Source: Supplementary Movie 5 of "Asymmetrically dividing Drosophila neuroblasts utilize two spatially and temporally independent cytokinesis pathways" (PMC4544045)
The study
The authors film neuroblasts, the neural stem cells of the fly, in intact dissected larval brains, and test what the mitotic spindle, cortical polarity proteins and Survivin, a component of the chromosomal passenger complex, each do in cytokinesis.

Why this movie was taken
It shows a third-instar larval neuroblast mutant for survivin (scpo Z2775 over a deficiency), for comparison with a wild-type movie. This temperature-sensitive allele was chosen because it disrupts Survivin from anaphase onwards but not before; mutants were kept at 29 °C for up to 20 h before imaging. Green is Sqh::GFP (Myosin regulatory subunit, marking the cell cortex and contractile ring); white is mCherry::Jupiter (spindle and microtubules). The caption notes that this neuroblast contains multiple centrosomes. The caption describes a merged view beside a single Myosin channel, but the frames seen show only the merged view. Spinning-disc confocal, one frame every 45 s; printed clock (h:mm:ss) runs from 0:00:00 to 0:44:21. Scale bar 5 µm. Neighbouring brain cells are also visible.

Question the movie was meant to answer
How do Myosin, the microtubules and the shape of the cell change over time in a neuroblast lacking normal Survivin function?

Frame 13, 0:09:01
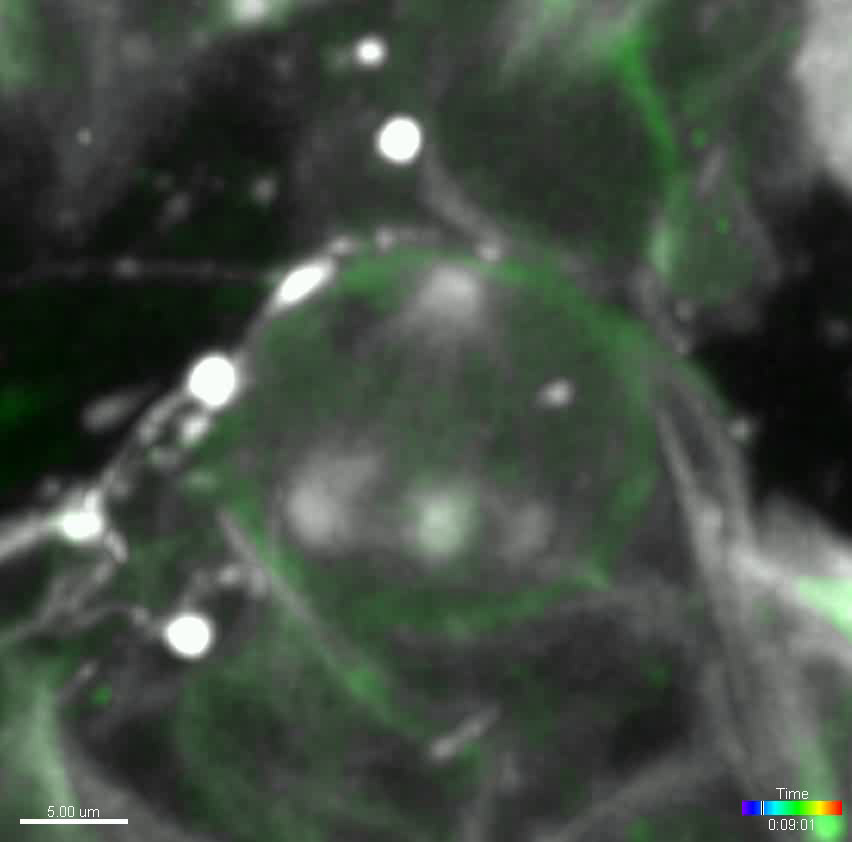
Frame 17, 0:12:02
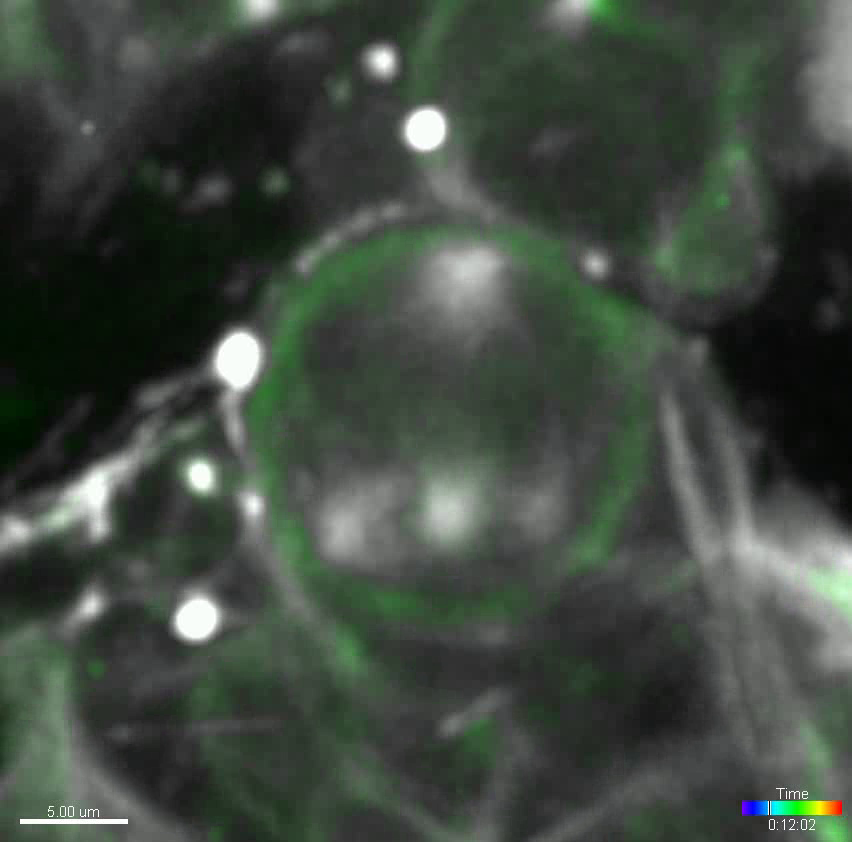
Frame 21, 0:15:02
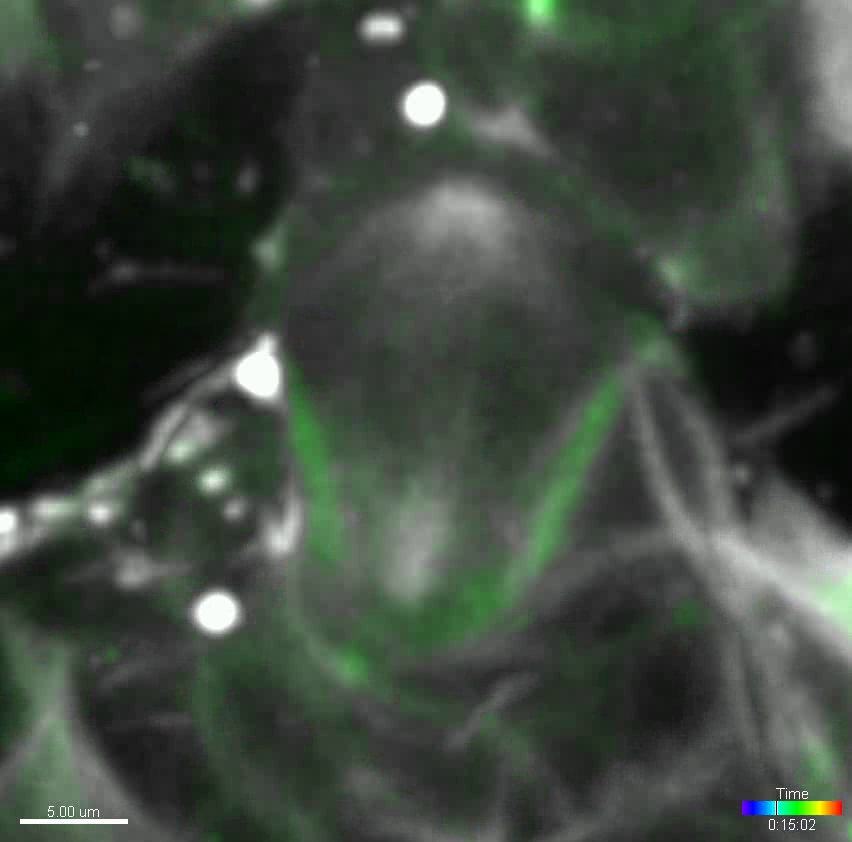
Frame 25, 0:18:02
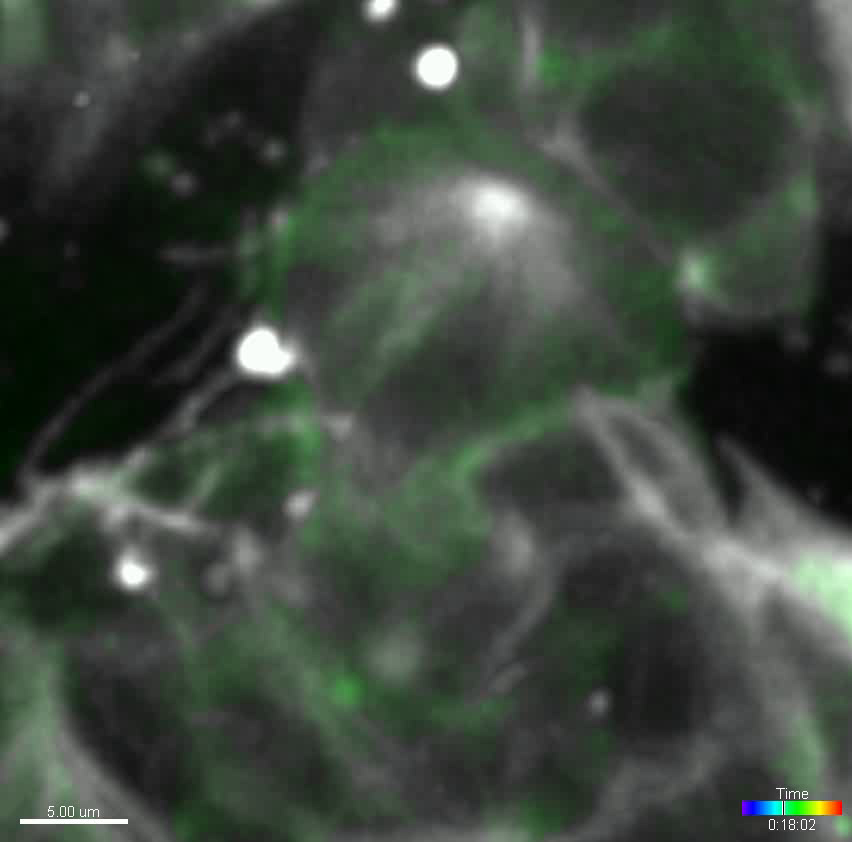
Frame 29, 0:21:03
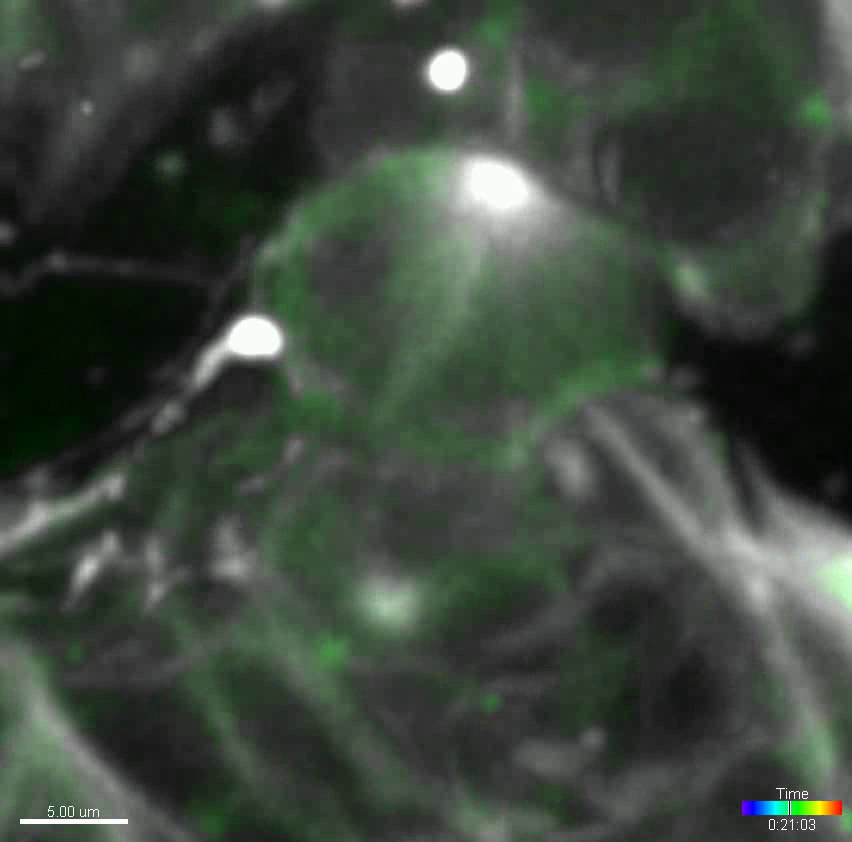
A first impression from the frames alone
Myosin signal coincides with only one of four spindle poles, and again with the inner pole at mitotic exit. Sqh overlies the middle inner aster from about 0:06:00 to 0:11:17, while the outer and flanking asters look Sqh-poor despite similar Jupiter brightness. A Sqh-tinged inner aster is seen again from about 0:18:48 to 0:22:33, when the brighter outer aster is almost pure Jupiter. Bleed-through should affect all asters of similar brightness, so it is a poor explanation. As inference, this pole may gather Myosin or Myosin-carrying vesicles, or the aster may lie against a Myosin-rich cortex above or below the plane. If real, the poles differ in composition, not only in position. It is not certain that the early and late asters are the same centrosome.

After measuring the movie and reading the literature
Green-tinted spindle pole is probably a merge artefact
In one dividing mutant fly neural stem cell, one of four microtubule asters looks green in the merged movie, but the one published Myosin-only image near the later green period shows no Myosin spot there, so the tint is probably a display effect; the earlier green period could not be tested.

What could not be tested comes first. No Myosin-only image covers the early green period (about 6:00-12:00), there is no z-stack, and my simulation of the merge did not reproduce the tint. All counts come from one cell in one movie.

A survivin-mutant neuroblast enters division with four microtubule asters. One of the two apical asters migrates across the cell and settles basally between the flanking ones. The first reader saw this aster, and later a basal aster at mitotic exit, look green, as if Myosin had gathered at a single pole.

The colour is there, at 1 of 4 asters. Its green excess jumps from 2.8 to 21.8 grey levels between frames 8 and 9, stays at 15-21 until frame 16 and is gone by about frame 18; the outer and left asters, similarly bright in Jupiter, stay at 2.5-3.7. The basal aster is tinted in frames 25-32 and white by frame 33, with little change in Jupiter at the end.

The colour need not mean enrichment. In this merge the green excess falls to a fixed floor wherever Jupiter is bright. White asters are therefore only bounded in Myosin, not shown to lack it, and a display difference of about 10% can flip one to green. The same rule weakens the argument used against bleed-through. At onset the green excess is equal at the aster and around it (21.8 and 19.9), a veil rather than a peak. Later the aster does exceed its surroundings by 4-9 levels, which counts against a pure veil.

The best evidence is printed. Figure 5d shows this cell with Myosin alone. At 24:00 the merged panel has a tinted basal aster and a tinted outer aster, but the Myosin panel shows only even cytoplasm at both. By cell shape this is near movie frames 30-33. At 00:00 none of the three visible asters has a Myosin spot. So in these merges an aster can look green without a Myosin spot. The limits: one panel, matched by eye, perhaps in another plane, and rendered differently, since the movie's outer aster is not tinted.

Against my reading, a simulated maximum merge over uniform Myosin predicts an excess of only 2.5-5, far less than seen. A brief real enrichment, or Myosin-rich cortex out of plane, remains possible for the early period. Neither of two other movies with asters shows so clear a tint, though small excesses occur.

Work I opened places neuroblast Sqh in cytoplasm, cortex and furrow, and actin or ER at centrosomes. I judge this a display artefact (about 65%); the cause of the early tint is inferred, and the raw two-channel stack would settle it.

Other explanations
(a) Real local Sqh::GFP at this pole in the early episode: about 12%. For: tint follows the aster for 8 frames and exceeds the uniform-Sqh simulation. Against: it would need a GFP display of about 190 at the core against about 110 nearby; no aster spot in the Myo panels at 00:00 (3 of 3 visible asters) or 24:00 (2 of 2), though neither falls in the early episode. (b) Myosin-rich cortex above or below the plane: about 12%. For: both tinted asters are basal and the late one is near basal cortex. Against: no cortical patch there in Fig. 5d at 24:00. Untested: no z-stack. (c) mCherry bleed-through or a focus offset between channels: about 8%. White asters only bound the GFP signal, so the first reader's argument against it is weak; but no spots in the Myo panels. (d) Coarse or lagging video colour alone: about 3%. The colour hole at a small bright speck resolves within one frame (f12 S 3.4, f13 2.5).

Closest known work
Nearest: PMC4544045 (opened), same cell, Myo-only panel without an aster spot; what is left is only the untested early tint. PMC5828666 (opened at passages): Sqh::GFP in neuroblasts is cytoplasmic in interphase, cortical at metaphase, furrow at telophase; no centrosomal Sqh in the passages read. PMC6545563 (opened at passages): Arp2/3-dependent actin at centrosomes in mitosis; actin, not one Myosin-positive pole. PMC4554919 (opened at passages): ER gathers unequally at neuroblast centrosomes; unequal poles, but ER. PMC7433902 and PMC5680339 (abstracts only): molecularly distinct neuroblast centrosomes; cortical Myosin flows. Searches found no match to one Myosin-positive pole among several.

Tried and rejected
Additive un-mixing (G-J as true Sqh) was set aside: the green excess reaches a fixed floor wherever Jupiter is bright, in this movie and near zero at the wild-type apical pole. A pure maximum merge over uniform Sqh was simulated and failed to reproduce the tint at the inner and basal asters (predicted 2.5-5, observed 15-27), so neither model is claimed as exact. Lagging chroma rejected as sole cause (2 of 2 speck frames). Whether the early and late asters are the same centrosome was not established: the early one elongates and is lost in the neck around f21-24.

